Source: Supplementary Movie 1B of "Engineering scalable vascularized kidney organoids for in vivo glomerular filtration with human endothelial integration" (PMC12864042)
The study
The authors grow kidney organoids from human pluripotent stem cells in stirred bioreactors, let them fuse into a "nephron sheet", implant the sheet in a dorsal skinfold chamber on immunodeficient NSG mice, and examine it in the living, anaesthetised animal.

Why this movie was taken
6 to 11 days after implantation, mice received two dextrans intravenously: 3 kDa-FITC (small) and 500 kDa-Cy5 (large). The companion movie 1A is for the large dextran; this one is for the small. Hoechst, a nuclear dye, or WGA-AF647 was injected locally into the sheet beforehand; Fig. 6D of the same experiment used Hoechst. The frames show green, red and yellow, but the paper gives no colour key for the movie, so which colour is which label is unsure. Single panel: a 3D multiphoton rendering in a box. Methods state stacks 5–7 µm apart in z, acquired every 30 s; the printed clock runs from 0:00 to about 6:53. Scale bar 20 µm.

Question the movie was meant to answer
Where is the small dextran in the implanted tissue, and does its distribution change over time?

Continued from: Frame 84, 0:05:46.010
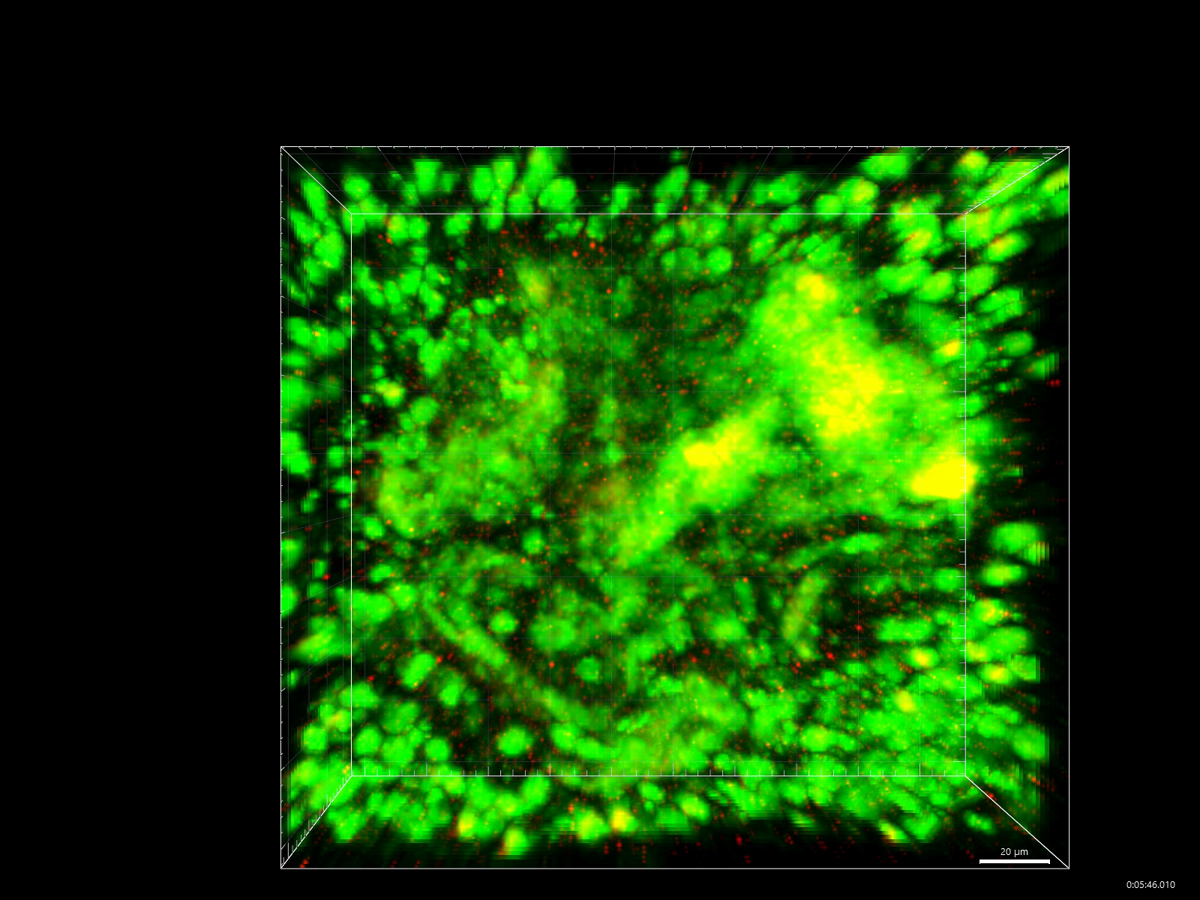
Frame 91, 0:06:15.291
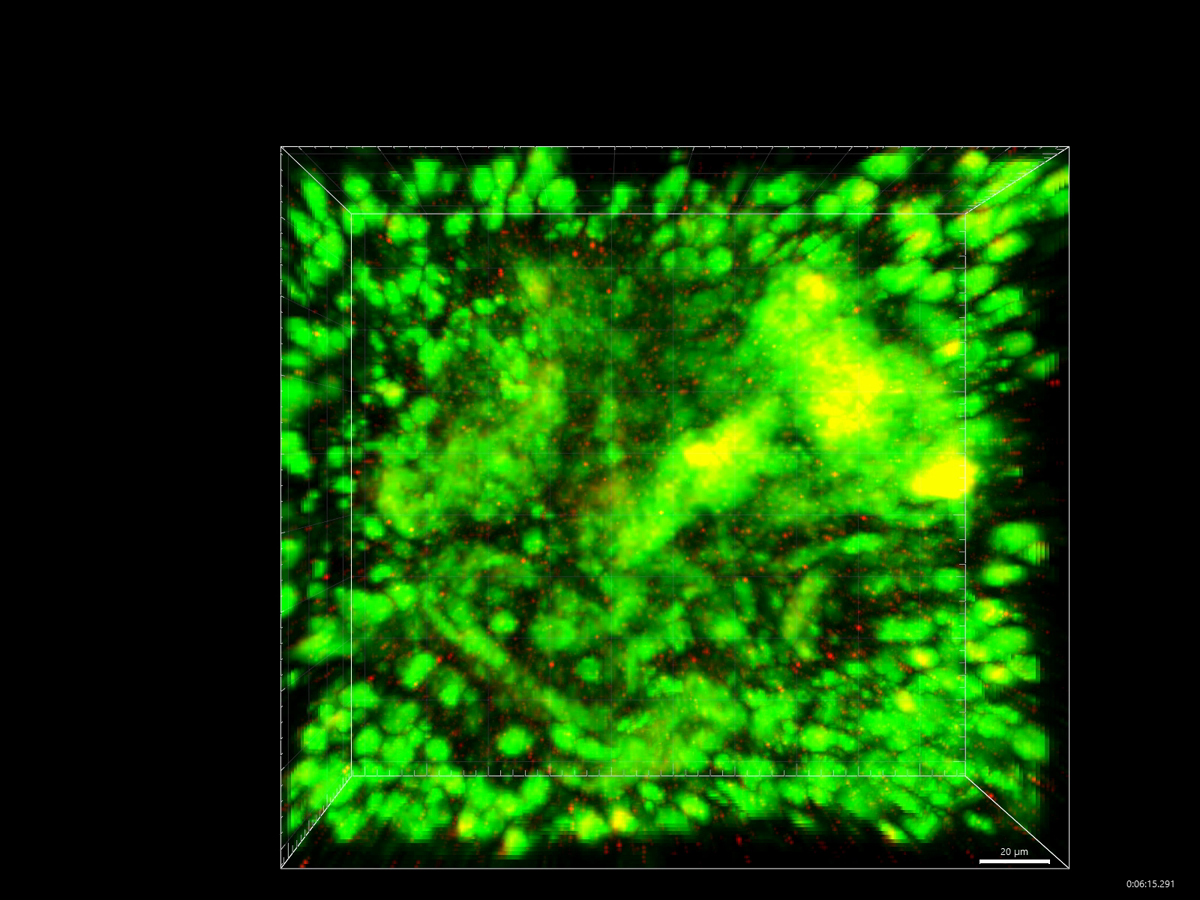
The graft shows no change over these 29 s: nuclei, central patches and single puncta, including those beyond the cells, all match, so one volume is almost certainly being repeated. A hold this long fits the stated 30 s between stacks, but the stillness itself says nothing about whether dextran is retained, exchanged or cleared.

Two features of this volume bear on where the tracers might be. Beside the far end of the trail, a faint haze carries the Cy5 signal with comparatively little FITC-channel signal. Bleed-through from nuclei explains that poorly. Large dextran left behind in leaked plasma after the small one has diffused away would fit, as would autofluorescence; selective passage of the small dextran should give the opposite ratio. The elongated body carries both signals along its length and appears to end within the tissue at both ends. That fits a stretched stromal cell or nucleus at least as well as a perfused capillary, which could nevertheless leave the sampled depth. Filtration remains unshown.

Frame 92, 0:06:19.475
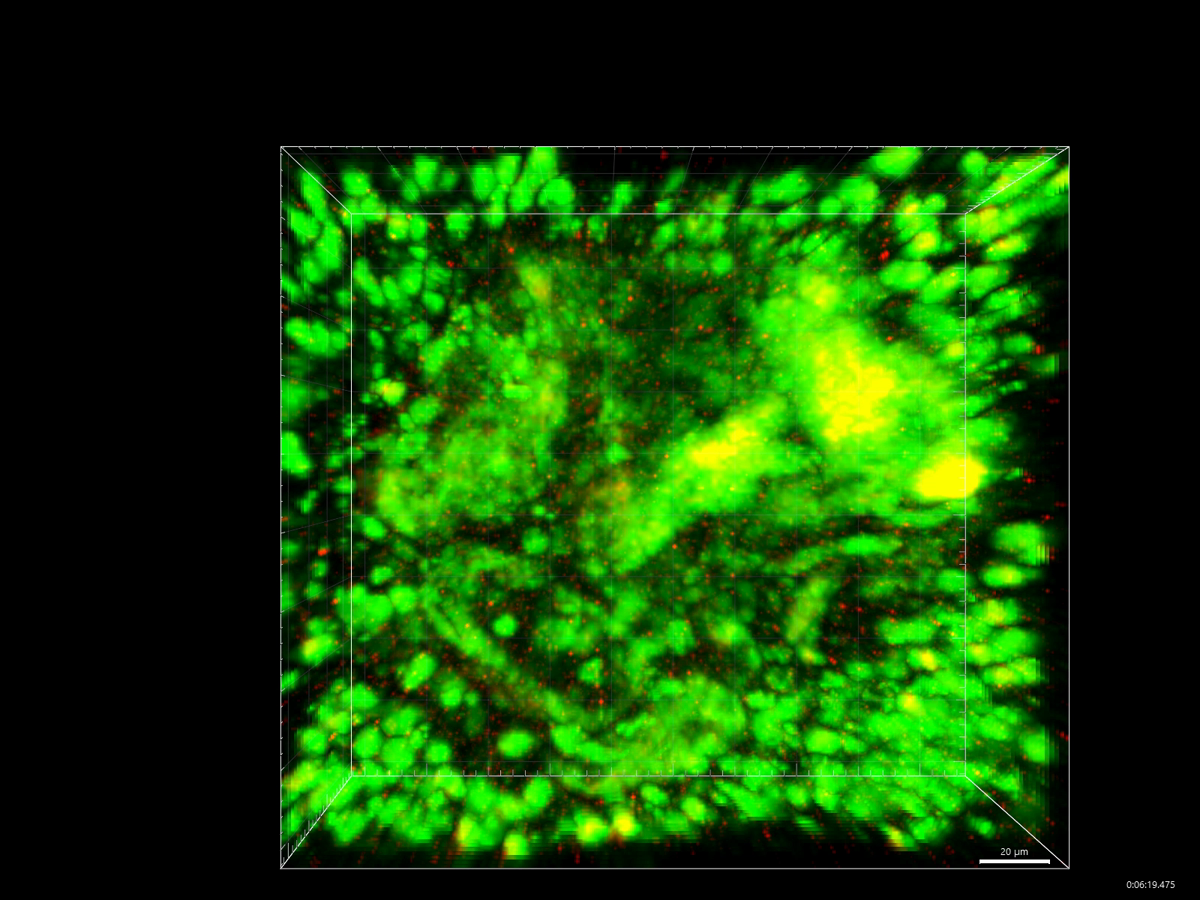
The graft keeps its Cy5-channel signal in the same central pools while the tissue creeps further. Nearly all puncta are replaced, so this is a new volume. The edge patch advances about 1.5 µm, the other margins also move outward while far-side nuclei hold position, and the field enlarges by nearly 1%, one of the larger single steps.

Brightness changes in opposite senses within one structure. The large patch's outer lobe loses the last of its saturated Cy5 signal and also dims clearly in the FITC channel, but its main core brightens and becomes more sharply granular. Washout or photobleaching alone would not brighten the core, so a change in sampled depth is the simpler explanation, although local redistribution is not excluded. The edge patch stays saturated.

The faint haze beside the trail persists, so it is probably real, but more of the FITC-channel signal overlaps it now, weakening the case for a place holding large dextran alone. The mixed-signal nuclei remain bright. No tracer front or filtration appears.

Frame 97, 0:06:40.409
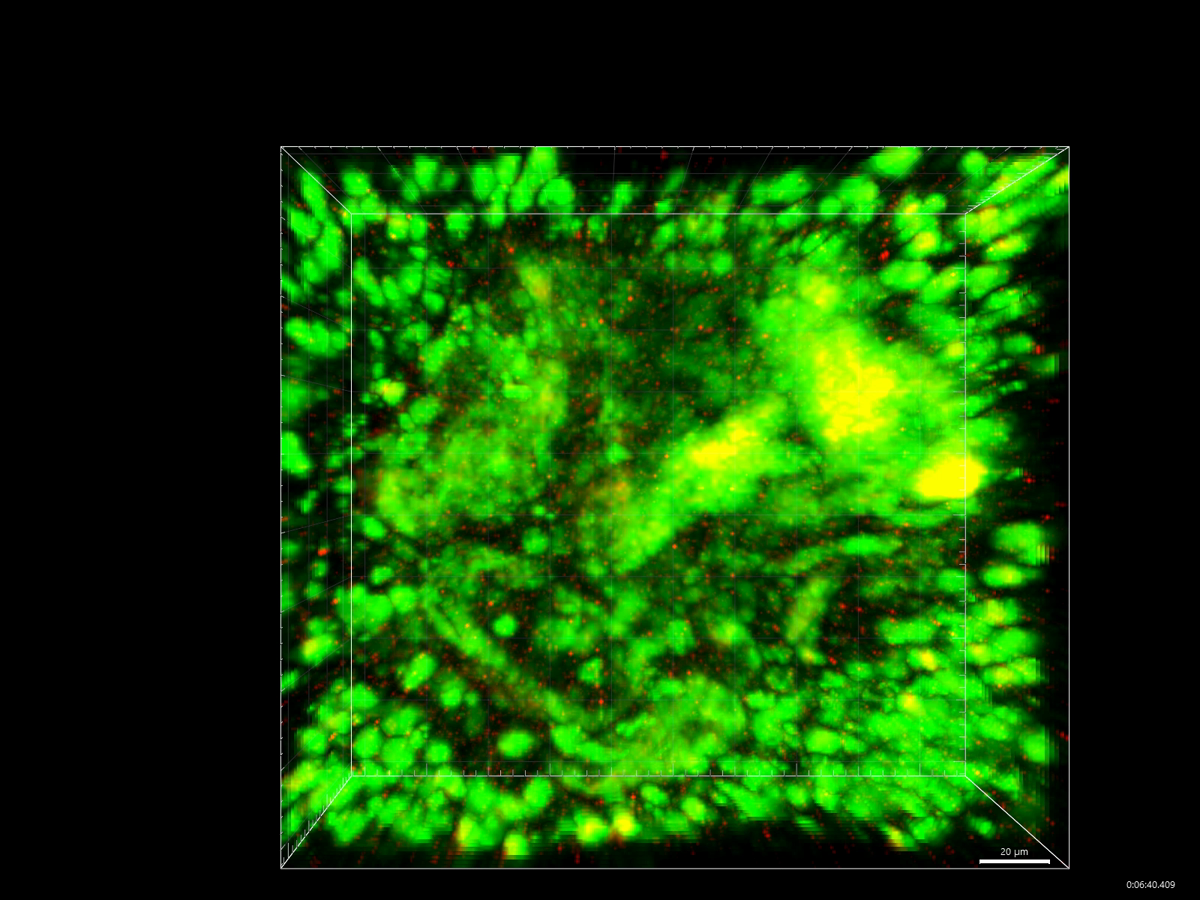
The graft shows no change over these 21 s: the nuclei, the central patches and even single puncta beyond the cells match throughout, so one volume is almost certainly being repeated. The stillness says nothing about whether dextran is held, exchanged or cleared.

Along one flank of the long diagonal band, a diffuse strip carries relatively more of the Cy5 signal than the band itself, which is mainly FITC-channel. Large dextran in interstitium or in a narrow vessel beside a band of cells or small tracer could produce this, but so could autofluorescent matrix, and no walls or flow are resolved. Beside the band lies a small ring with a darker centre, only about 6 µm across. That is the size of one nucleus, too small for a tubule cut across, so the dark centre is more likely a nucleolus or a nucleus with dye at its rim than a lumen, and it offers no evidence of filtrate.

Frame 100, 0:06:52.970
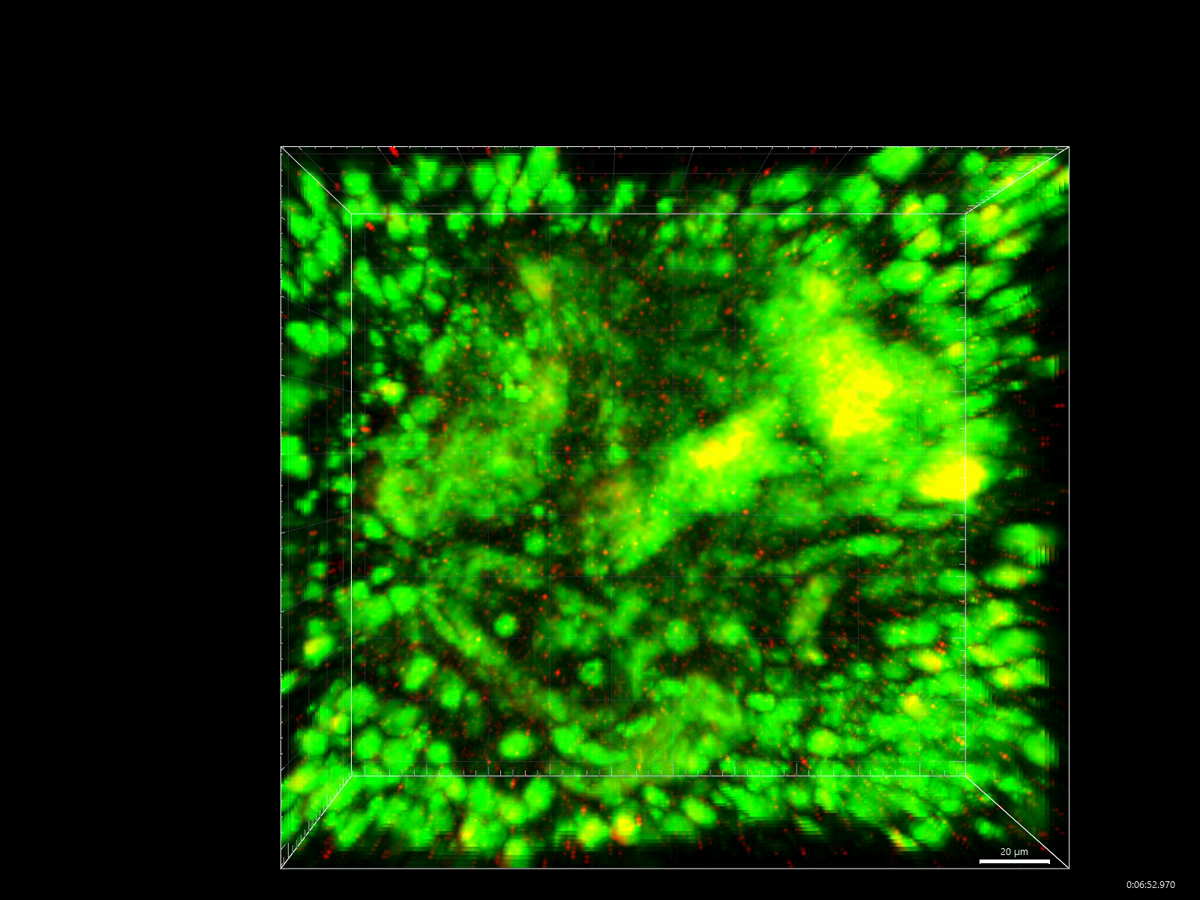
The graft ends the movie with its Cy5-channel signal still in the same central pools, while its slow displacement almost pauses. Nearly all puncta are replaced, so this is a new volume, but the edge patch moves no more than about 1 µm and most nuclei much less.

The core and edge patch dim by about 4%, the outer lobe stays unsaturated, and the same mixed-signal nuclei persist below the edge patch, if anything brighter in the Cy5 channel. Signal that has built up in individual cells while their neighbours stay dark fits damaged cells, growing autofluorescence or altered Hoechst better than a general change in detection. The haze beside the trail and the strip along the diagonal band also persist, which favours real sources over noise, though neither shows a wall or flow.

Across the movie, the probable large dextran is concentrated in a few pools, while the FITC channel is spread far more widely but cannot be divided into small dextran and nuclear dye. No tracer arrival, spreading front or lumen filling is seen, and filtration is neither shown nor excluded.

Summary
The graft is human kidney organoid tissue living in a mouse skinfold, where host vessels would have to deliver the intravenous dextrans. The signal left when one channel is hidden at 1:39 and 2:46 matches the companion movie of the large dextran, so it is probably 500 kDa-Cy5. The signal unique to this movie is then the 3 kDa-FITC channel, which also outlines nuclei, probably through Hoechst. Cy5 is concentrated from 0:00 in a large two-lobed patch, a smaller patch with a faint trail and a compact edge patch, all inside a wider FITC-bright zone.

A new volume appears about every 33 s and is held between times. The pools remain to 6:52, but the large patch's outer lobe loses about 70% of its Cy5 signal while the core, smaller patch and edge patch lose 14 to 23%. FITC in that lobe falls too. The rounded mass below the trail fades in both channels, exposing bands and separate nuclei. Meanwhile the field enlarges evenly by about 6% and the edge patch moves about 12 µm, so the tissue probably rises toward the viewer with sideways drift, or swells. Fine puncta, mostly replaced at each volume, are largely noise.

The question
The movie answers only partly. If the channel assignment is right, the small dextran belongs to the widespread signal, not to the isolated patches: it could lie in the central pools, where both signals coincide, and in the haze and bands beyond them, where Cy5 is weak. That pattern is what wider spread of the small tracer would give, but Hoechst, saturation and unequal display could give it as well. The FITC distribution changes mainly by fading in the outer lobe and below the trail, together with Cy5, which depth change could explain. Tracer is already present at 0:00, and no arrival, spreading front or newly filled lumen appears. Without resolved vessels, glomeruli or tubule walls, filtration, leakage and uptake cannot be separated.

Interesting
First, some peripheral nuclei gain Cy5-channel signal steadily. Of 117 followed, 14 rise nearly threefold on average, while the others stay flat on average and the FITC channel, near its display limit, hardly changes. I am fairly sure of the rise, not its cause. Intact nuclei should exclude 500 kDa dextran, so dying cells, growing autofluorescence or Hoechst converted by light, which can emit into the red (PMC6392149), are candidates. A membrane-impermeant death dye and single-label controls would test this.

Second, the outer lobe fades in both channels while the core persists. It may leave the sampled depth, or drain separately. Confidence is low. Unsaturated, drift-corrected stacks with vessel and tubule markers would help.

Third, displacement grows with distance from a point on the far side: about 12 µm at the edge patch, 6 µm at the smaller patch and almost none at far-side nuclei. Its evenness in all directions argues against simple one-sided stretching. Fixed landmarks and a rendering without perspective would separate swelling from movement in depth.

